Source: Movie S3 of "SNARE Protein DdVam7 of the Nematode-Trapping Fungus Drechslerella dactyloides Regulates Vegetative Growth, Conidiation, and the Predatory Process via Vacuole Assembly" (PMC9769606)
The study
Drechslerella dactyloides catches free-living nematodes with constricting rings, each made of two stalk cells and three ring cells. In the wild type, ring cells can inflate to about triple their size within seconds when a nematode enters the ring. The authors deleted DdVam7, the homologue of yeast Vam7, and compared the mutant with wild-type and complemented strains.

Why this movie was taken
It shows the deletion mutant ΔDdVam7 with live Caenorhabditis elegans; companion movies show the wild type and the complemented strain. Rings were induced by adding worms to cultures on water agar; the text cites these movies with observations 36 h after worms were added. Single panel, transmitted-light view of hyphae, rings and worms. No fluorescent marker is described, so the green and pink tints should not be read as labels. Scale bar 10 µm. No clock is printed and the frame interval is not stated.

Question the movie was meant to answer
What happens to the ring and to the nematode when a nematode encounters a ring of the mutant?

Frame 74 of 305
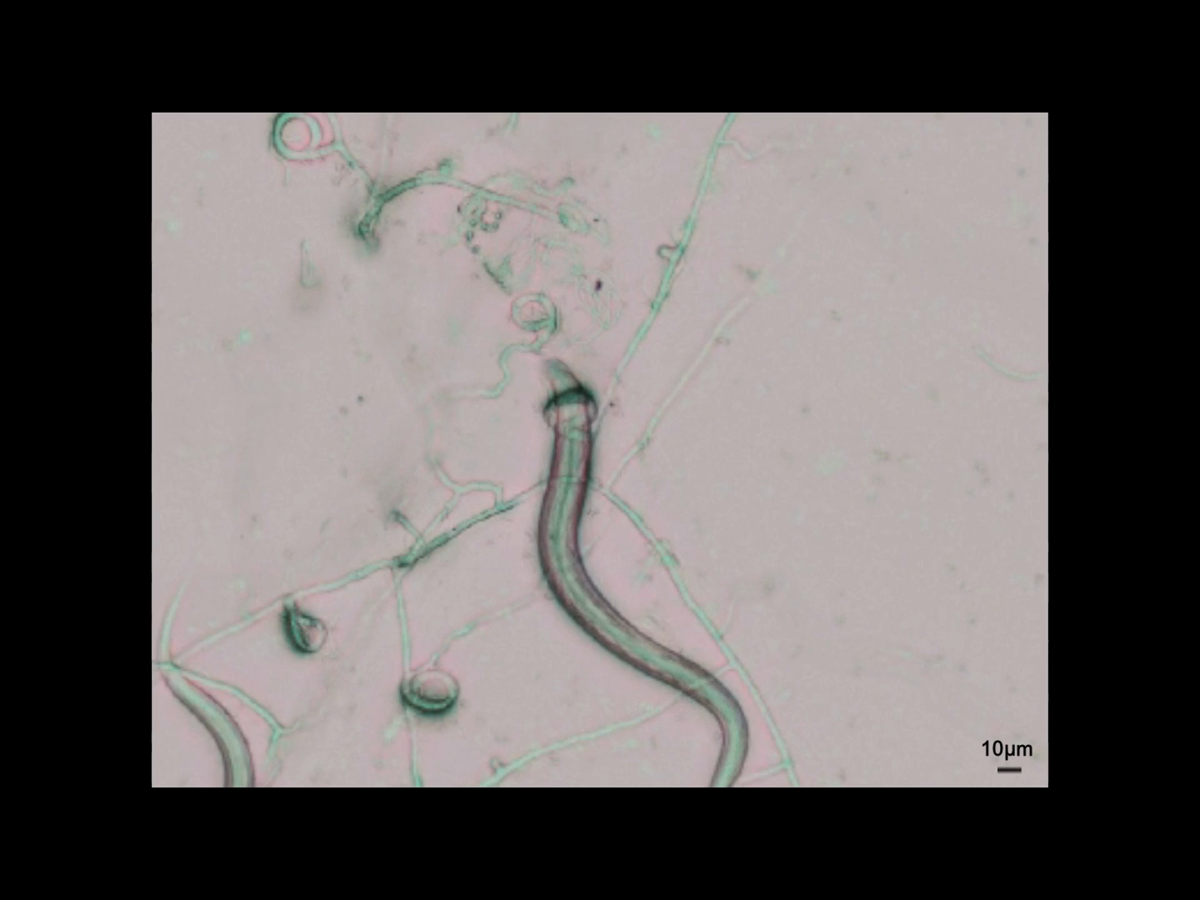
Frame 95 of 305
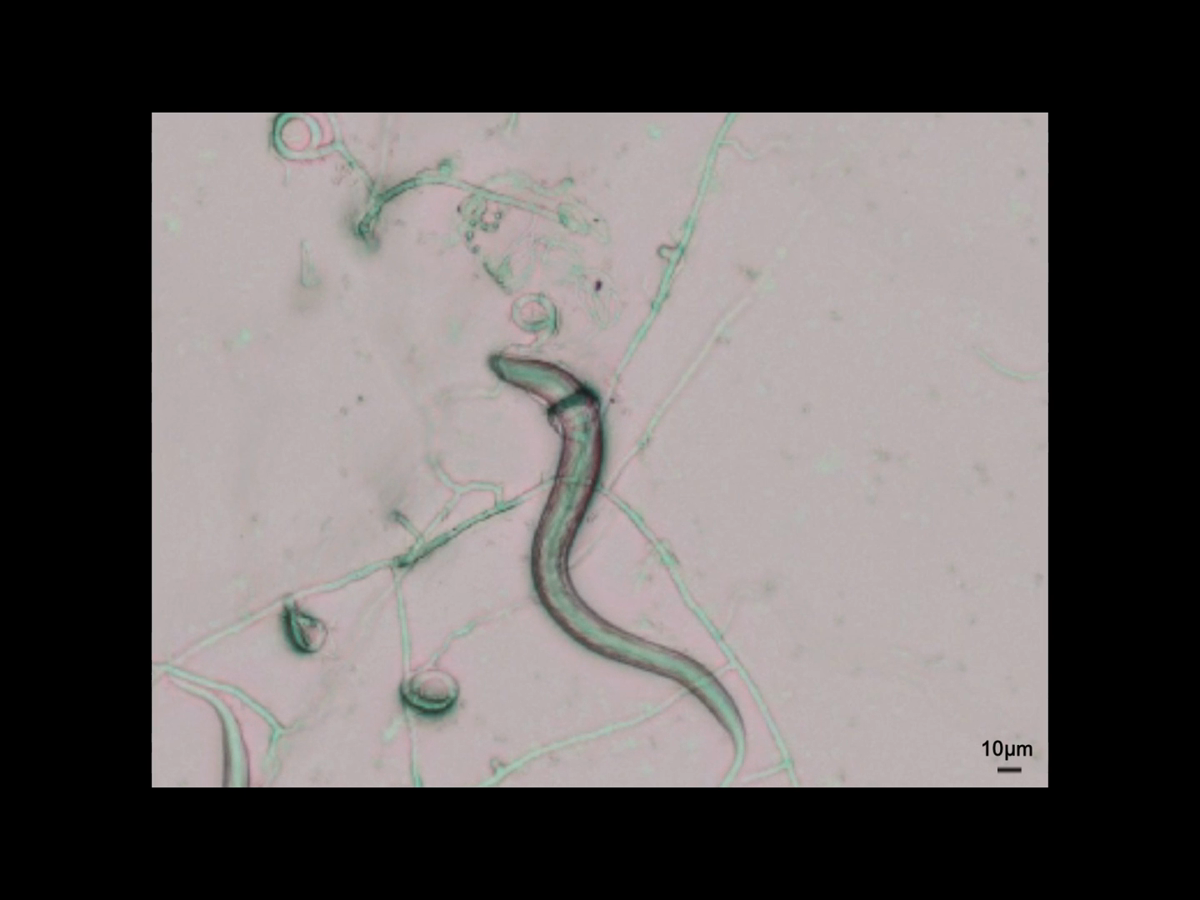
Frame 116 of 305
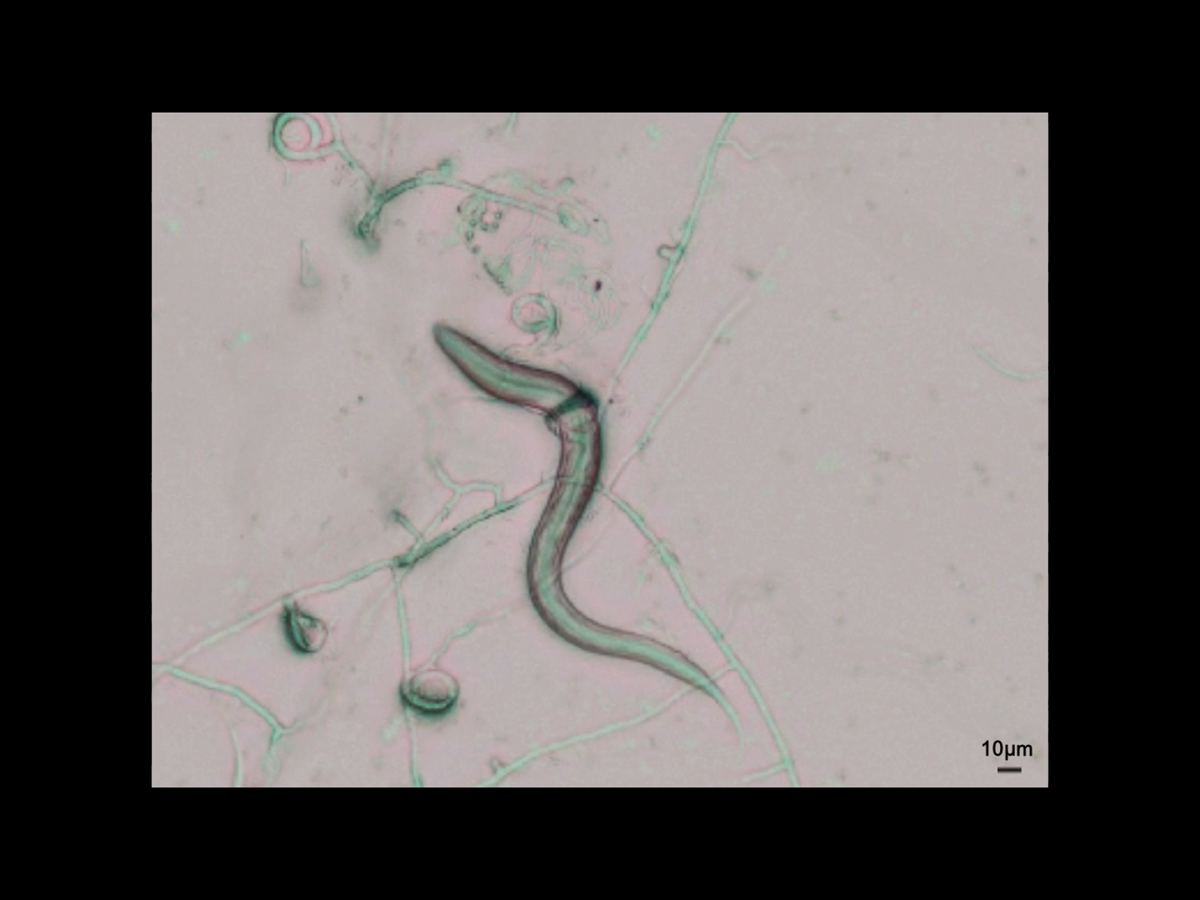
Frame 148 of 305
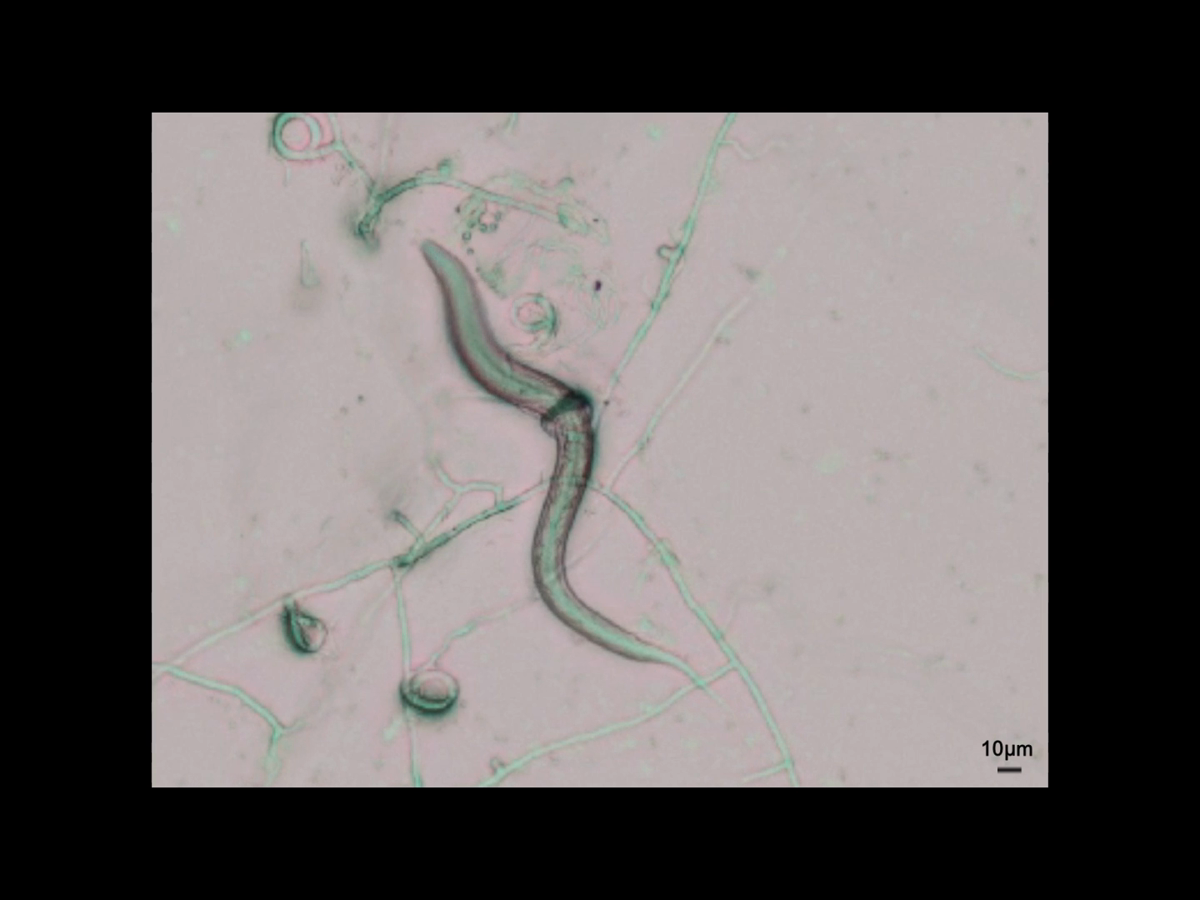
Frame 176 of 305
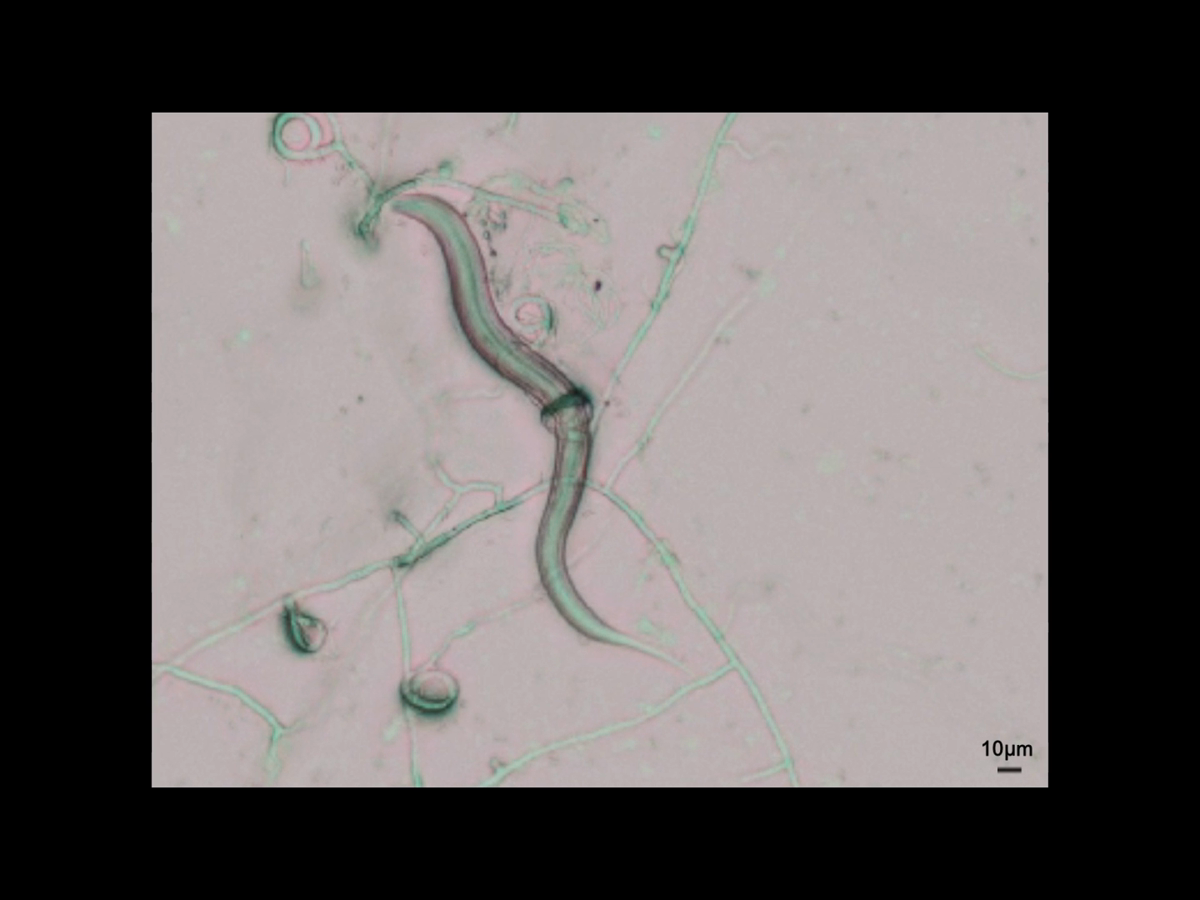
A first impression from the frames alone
Near-complete passage of a worm fails to inflate the mutant ring, which ends in its starting form. The worm pushes its head, thickest part, midbody and most of its tail through the lumen. The ring stays a narrow collar about 20 µm across and is open again at frame 305. In constricting-ring fungi generally, contact on the inner face makes the ring cells swell within seconds, and the companion wild-type and complemented rings do fire. This ring received a long, snug stimulus along most of a body and showed no lobes, not even slow ones. The cause could be failed sensing, failed vacuole or membrane remodelling, or an immature ring. One encounter cannot separate these.

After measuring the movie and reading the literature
Worm crawls through a mutant fungal snare
In the one encounter filmed, a worm crawls almost completely through a snare of the mutant fungus and the snare does not swell, which is what the authors report and what the movie was made to show.

What cannot be tested comes first. There is one mutant encounter on film, no clock, and many repeated frames. The movie cannot show how often mutant rings fail, how long contact lasted in seconds, or why this ring failed.

What is seen is clear. In 1 of 1 mutant encounter a nematode pushes its head into the ring at about frames 53-61, its trunk fills the ring to about frame 253, and its tail slips out around frames 278-300, with faint streaks of tail left at frame 305. The ring's front arc lies over the worm and is dragged by it, so the worm went through. The ring cell measures 3.5 µm across before contact, 3.1-4.2 µm during and after it. The same measurement on the wild-type ring rises from about 4 µm to 7-8 µm. Against a perfectly inert ring, a second measure rises from 4.8 to 6.1 µm in mid-passage, while the ring is tilted over the dark body, and falls again. The first measure ends 0.7 µm high. A change of about 20-25% cannot be excluded; normal inflation can. In the complemented movie the measure is ambiguous, but the pictures show swelling.

This is the result the movie was made to show. Its legend says a nematode enters and escapes from a mutant ring, and the text says the same. The test that the first reader wanted, a stimulus bypassing touch, is in the paper: heat at 72 h inflates none of the mutant rings and most wild-type rings, repeated in growth-matched cultures and with a SNARE-domain deletion. For the strain, a purely sensory defect is therefore unlikely. For this particular ring it is inferred. Failed machinery and failed maturation stay unseparated: about 1% of mutant rings, or roughly 10% in growth-matched plates, inflate after a week, the authors themselves suggest impaired maturation, and a reviewer doubted vacuole fusion as the cause.

The nearest other paper shows an immature wild-type ring letting a worm escape, and another SNARE mutant, ΔDdSnc1, with the same passage without inflation (PMC10651832). Nothing is left as new.

One caution for readers of the control movies: the wild-type ring holds its worm from frame 1 and swells near frame 171, the complemented one near frames 66-78. Swelling is not immediate on threading in 2 of 2 controls, so the roughly 240 frames in the mutant are not by themselves a strict test. The population counts carry the conclusion.

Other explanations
1. Failed touch sensing alone, about 5%. For: touch is the stimulus filmed. Against: heat also fails at 72 h. Not tested on this ring.
2. This ring was merely young, regardless of genotype, about 7%. For: immature wild-type rings let worms escape and look the same as mature ones (PMC10651832); the age of this ring is unknown. Against: 0% inflation in the population at 72 h.
3. Too little time, or a longer latency, about 3%. For: the wild-type ring already holds its worm at frame 1 and visibly swells only at about frames 171-174, and the complemented ring at about 66-78, so swelling does not follow threading at once in 2 of 2 control movies. Against: about 240 frames of threading in the mutant, and heat failure. Frame intervals are unknown.
4. Worm slid over the ring, or swelling missed, under 1% for wild-type-sized swelling. Against: overlap order and the wild-type positive case. A small change of about 20-25% is not excluded.

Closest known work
PMC9769606 (source, passages and figures opened): the same event in the same movie, with population counts and the heat test that the first reader proposed. Nothing is left as new.
PMC10651832 (passages read): nearest other paper. ΔDdSnc1 rings of the same fungus let worms pass without inflating, and an immature wild-type ring lets a worm enter and escape on video. Differs in gene and in the proposed membrane-reservoir mechanism.
PMC9322116 (passages read): ΔDdaCrz1 lowers inflation; partial defect.
PMC10607529 (passages read): DdaFIG knockdowns lower inflation to about 49-74% of wild type at 24 h.

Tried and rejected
Colour-mask area of the ring: broken up by the worm in frames 70-270. Mid-passage thickening as slow swelling: coincides with tilt and overlap and reverses, not strictly excluded below about 25%. Outline spacing in the complemented ring: ambiguous. Latency in seconds: no clock, repeated frames, and mouse cursors in the control recordings. First scale-bar search hit the black border for the main and wild-type movies; main redone, wild type read by eye. Earlier statement that Fig. 3A shows 83% for the wild type: corrected, the figure plots about 95%.

